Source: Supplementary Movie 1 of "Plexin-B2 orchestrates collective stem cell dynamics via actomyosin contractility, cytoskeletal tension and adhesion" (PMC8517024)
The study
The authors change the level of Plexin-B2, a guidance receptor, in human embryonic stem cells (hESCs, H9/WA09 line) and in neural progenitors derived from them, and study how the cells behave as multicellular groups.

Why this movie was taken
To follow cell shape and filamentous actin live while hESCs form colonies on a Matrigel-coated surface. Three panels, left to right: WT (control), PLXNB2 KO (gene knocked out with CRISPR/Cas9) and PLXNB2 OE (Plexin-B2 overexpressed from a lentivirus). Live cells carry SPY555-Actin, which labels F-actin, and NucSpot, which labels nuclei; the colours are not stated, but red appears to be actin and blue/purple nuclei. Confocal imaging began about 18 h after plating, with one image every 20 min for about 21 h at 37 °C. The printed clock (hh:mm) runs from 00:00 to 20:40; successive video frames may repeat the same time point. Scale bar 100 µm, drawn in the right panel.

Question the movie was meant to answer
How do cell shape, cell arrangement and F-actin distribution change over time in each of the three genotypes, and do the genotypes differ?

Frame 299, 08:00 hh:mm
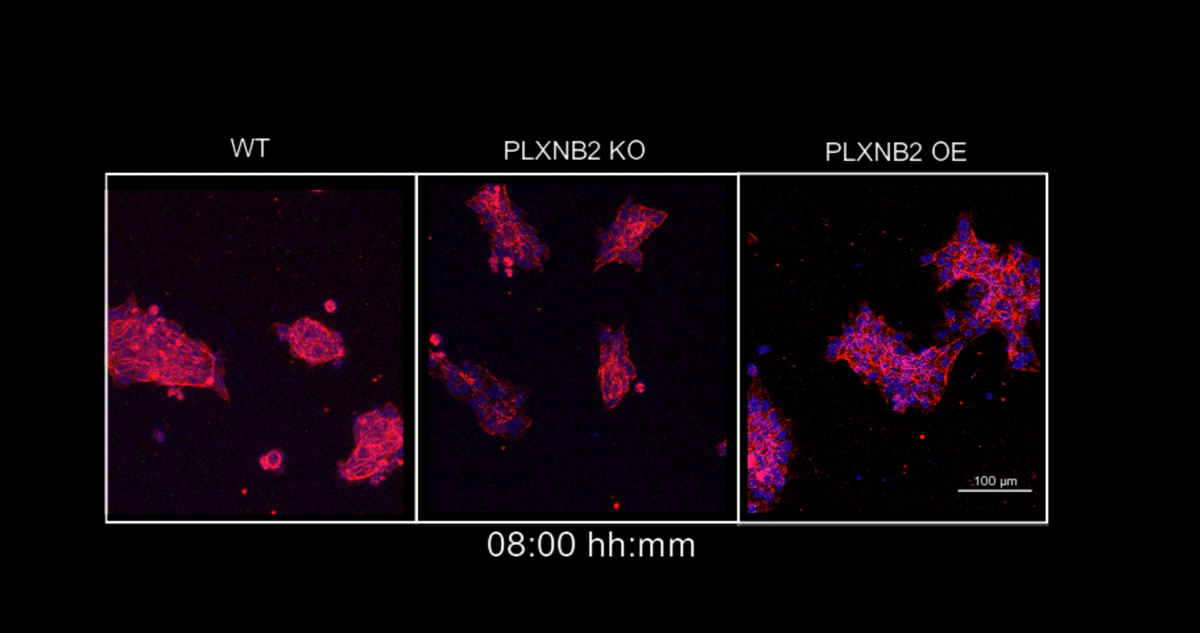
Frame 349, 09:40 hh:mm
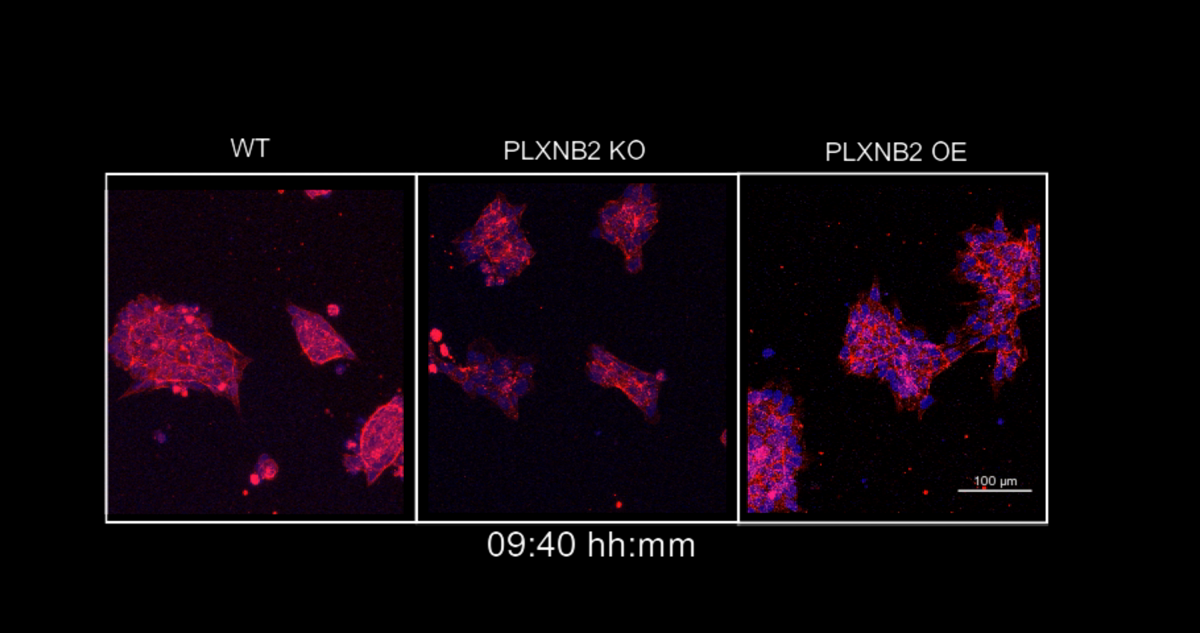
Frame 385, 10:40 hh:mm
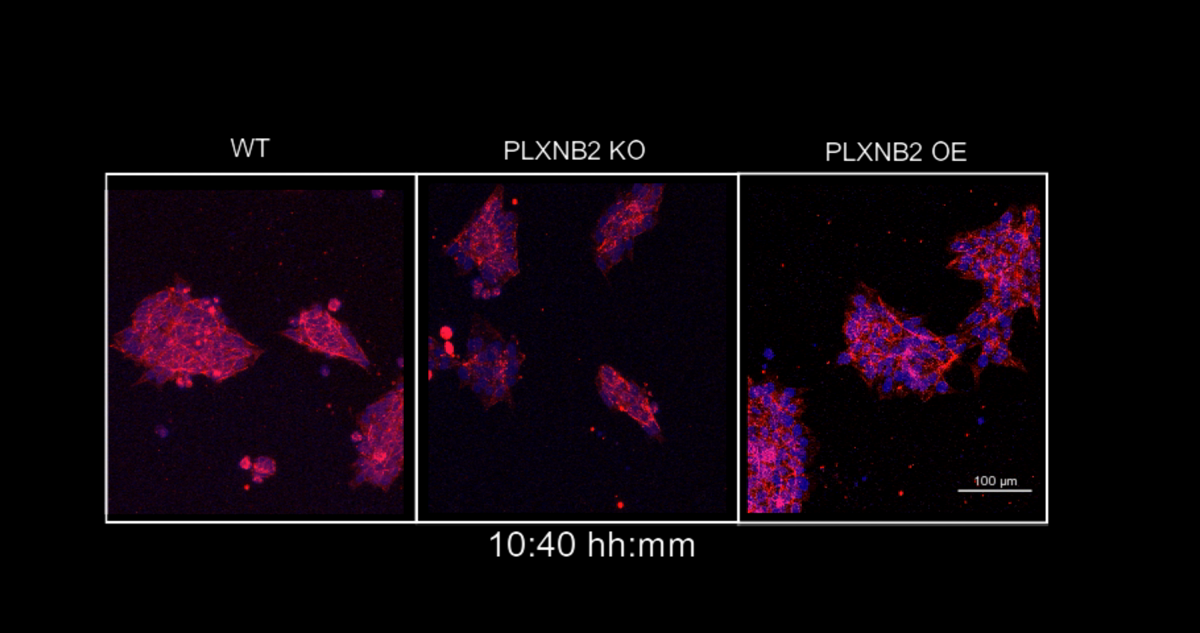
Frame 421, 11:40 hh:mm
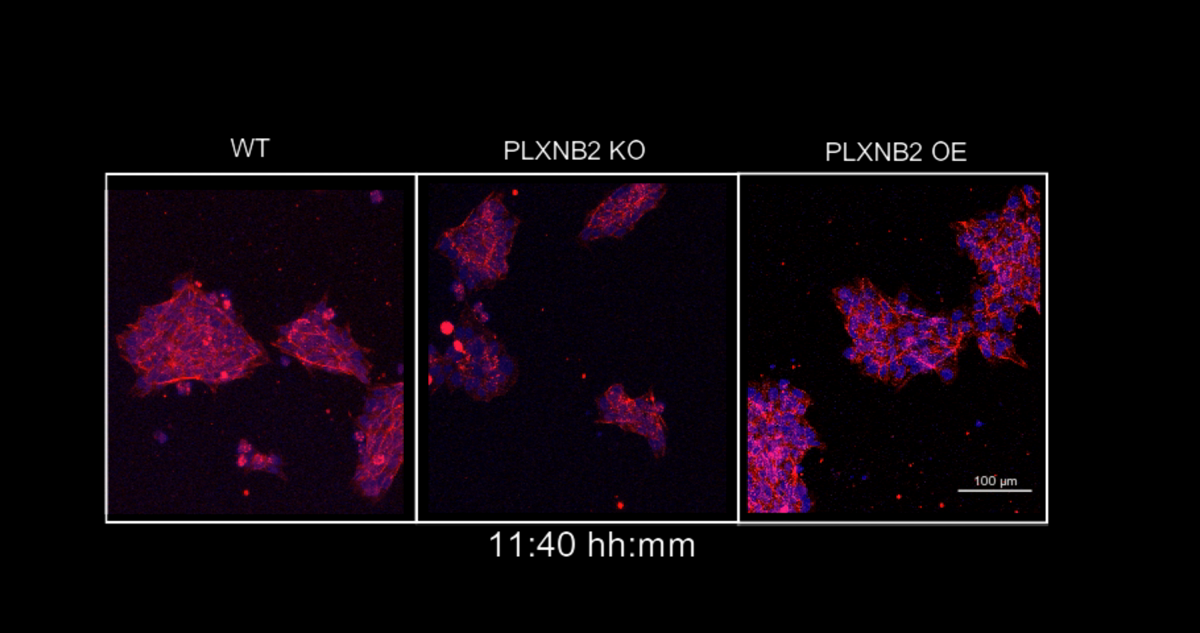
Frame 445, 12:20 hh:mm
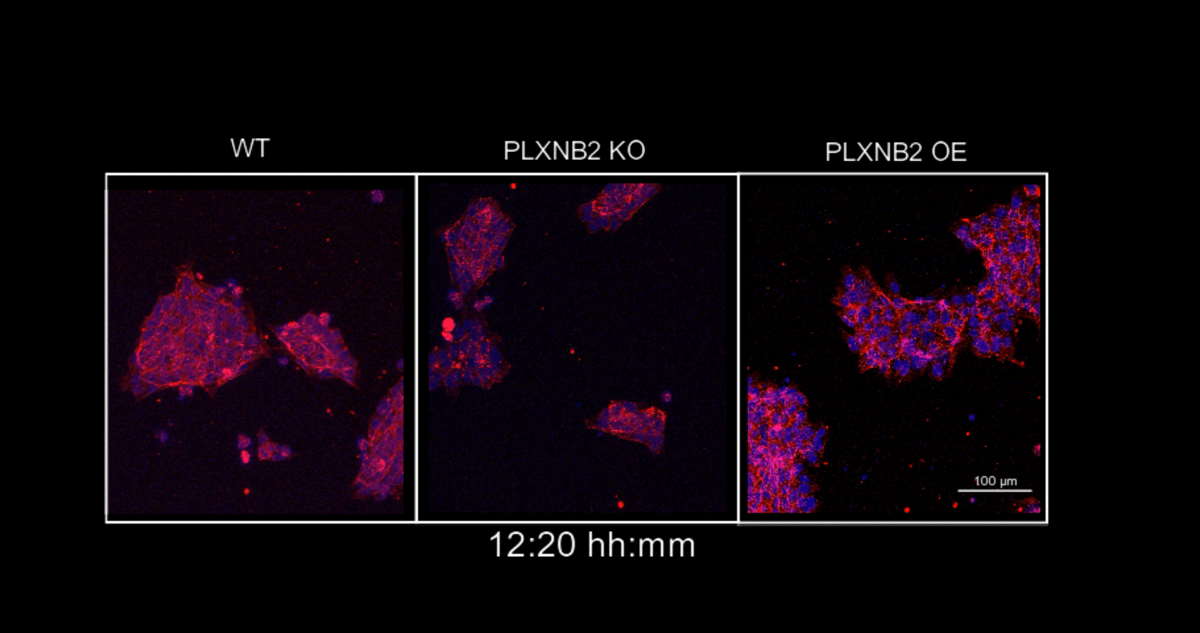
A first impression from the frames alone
A KO island crawls far across the dish while neighbouring islands move elsewhere. Seen: between about 08:00 and 18:20 the central KO group moves from mid-field to the lower edge. By eye against the scale bar this is roughly 150 µm, or about 15 µm/h. Over the same hours the lower-left group moves up and joins its neighbour, and the upper-right group stays near the top. A small stationary particle near the lower edge keeps its place, so stage drift cannot explain it. The notes treat protrusion and recoil as back-and-forth exchange, but here repeated foothold exchange adds up to net travel, including a trailing stretched cell at 16:20. Inference: small KO groups may be cohesive migrating clusters, with adhesions failing mostly at one end. Small size alone could also make them mobile.

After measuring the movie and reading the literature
One stem-cell island crawls across the dish
One of four small islands of human stem cells lacking Plexin-B2 crawled about 170 micrometres in ten hours as a single group, faster and straighter than the six other islands that could be tracked, but stem-cell colonies are already known to crawl and one island cannot show that the missing gene caused it.

Human embryonic stem cells plated on Matrigel gather into small islands that shift about, meet and fuse. The first reader noticed one island of Plexin-B2-null cells that crossed much of the field, and asked whether such islands are migrating clusters whose grip fails at one end.

Two needed tests cannot be run here. There is only one free WT island of matching size, followed to about 10:20, and no OE island. No adhesion marker was filmed. A gene effect and a mechanism are therefore untested.

The travel itself is real. After subtracting debris drift, the island's centre moved 171 µm between 08:00 and 18:20, with a net/path ratio of 0.77. Its upper and lower edges moved together and its area stayed near 5,000 µm², so it translated rather than spread; the threshold makes no difference. Drift over those hours was 11 µm, in another direction. A rounded cell that it left behind at about 12:20 stayed almost still. The bright landmark particle, however, held its place only until about 16:00.

It is one island: 1 of 4 KO and 0 of 3 WT islands made such a run. Its best four hours covered 89 µm; the other six reached 43-57 µm. I first took it for the longest stretch of a common walk. Resampling the other islands' motion speaks against that: any of seven islands reaches 89 µm in four hours with probability 0.005-0.022, and 164 µm in 9.3 h almost never. The pool is small and partly cropped by image edges, but the island seems to have changed state.

Is the knockout the cause? Over 01:20-10:20 the island and the size-matched WT island moved at 14.1 and 13.7 µm/h. In their only overlap during the run, 08:00-10:20, the KO island was faster and straighter: 19.7 against 13.9 µm/h. Yet a KO sister of similar area did no better than that WT island over four hours (46 µm each), and the paper finds no significant KO-WT difference in single-cell displacement at colony edges. A trailing stretched cell at 16:20-16:40 fits rear release, but the long axis turned freely relative to the motion, so no fixed rear is seen.

The source paper says generally that its cells were highly motile and small clusters collided; I found no island tracks in it. Migration of whole H9 colonies on Matrigel, mainly superdiffusive, is published. My reading is a spontaneous switch of one small stem-cell island into persistent crawling (about 70%), with a Plexin-B2 effect possible (about 12%) but unsupported.

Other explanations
1. Loss of Plexin-B2 makes small clusters more persistent (about 12%). For: the longest run is in the KO panel, and the 08:00-10:20 comparison with WT favours it. Against: 3 of 4 KO islands made no run this long; the similar-area KO sister equals the WT island at 4 h, though it touches the edge in 38% of frames. The paper's single-cell edge displacement is n.s. for KO vs WT.

2. One lucky stretch of the same walk as the other islands (about 5%). Tested and disfavoured, limited by a small, partly cropped pool.

3. Stage drift or flow (under 2%). Drift is 11 µm against 171 µm and in another direction; islands in one field move oppositely. The WT panel does shift about 41 µm in its first 2 h and was corrected.

4. Shape change, cropping or segmentation (under 3%). Both edges move, area is stable, result is threshold-independent.

5. Adhesions failing mostly at one end: mechanism, untested. No fixed rear seen: long axis to motion 10-77°. Front/rear actin 0.61-1.15, below 1 in 8 of 10 time points, uncorrected for thickness. One trailing stretched cell fits rear release.

6. A cue outside the view or in the coating (about 8%): cannot tell.

7. Small size alone: not sufficient. The smallest WT island (about 1,300 µm²) moves at 22.7 µm/h but only 37 µm net in 11.3 h.

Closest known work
NEAREST: PMC11595361 (opened). Same: whole-colony centroids of hPSC, including H9, on Matrigel/mTeSR1; mainly superdiffusive; persistence falling over 20-24 h; median instantaneous speeds 0.09-0.22 µm/min (5-13 µm/h), with speeds up to ten times larger at lower frequency. Differs: unperturbed lines, bright-field, tracks up to days. Left as new: one Plexin-B2-null island with a 9-10 h run at 21.5 µm/h; no more than that.

PMC4110749 (opened). Same: superdiffusive and Brownian-like hESC subpopulations. Differs: single cells soon after plating.

PMC5428844 (opened). Same: hESC kinematics, single-cell speed 16 µm/h. Differs: singles and pairs, diffusive random walk.

PMC9943890 (abstract only): rotation of free epithelial colonies. PMC3179467 (abstract only): Plexin-B2 negatively regulates macrophage motility; single cells. PMC7846610 (abstract only): Plexin-B2 and glioblastoma infiltration.

In 8 searches no paper was found tracking whole Plexin-B2-null hESC islands.

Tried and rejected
- 'One lucky stretch of the common walk', my first reading: tested in a check and disfavoured.
- A 101 µm 4 h displacement for the tiny WT island: included an uncorrected shift of the WT panel in the first 2 h.
- WT track extended to 12:20: jumps up to 140 µm from merging; cut at 10:20. Lower-left KO track cut at 12:00 for the same reason.
- Fixed front-rear polarity: not found.
- Uncorrelated random-turn p-value: too easy a null, replaced by a check.

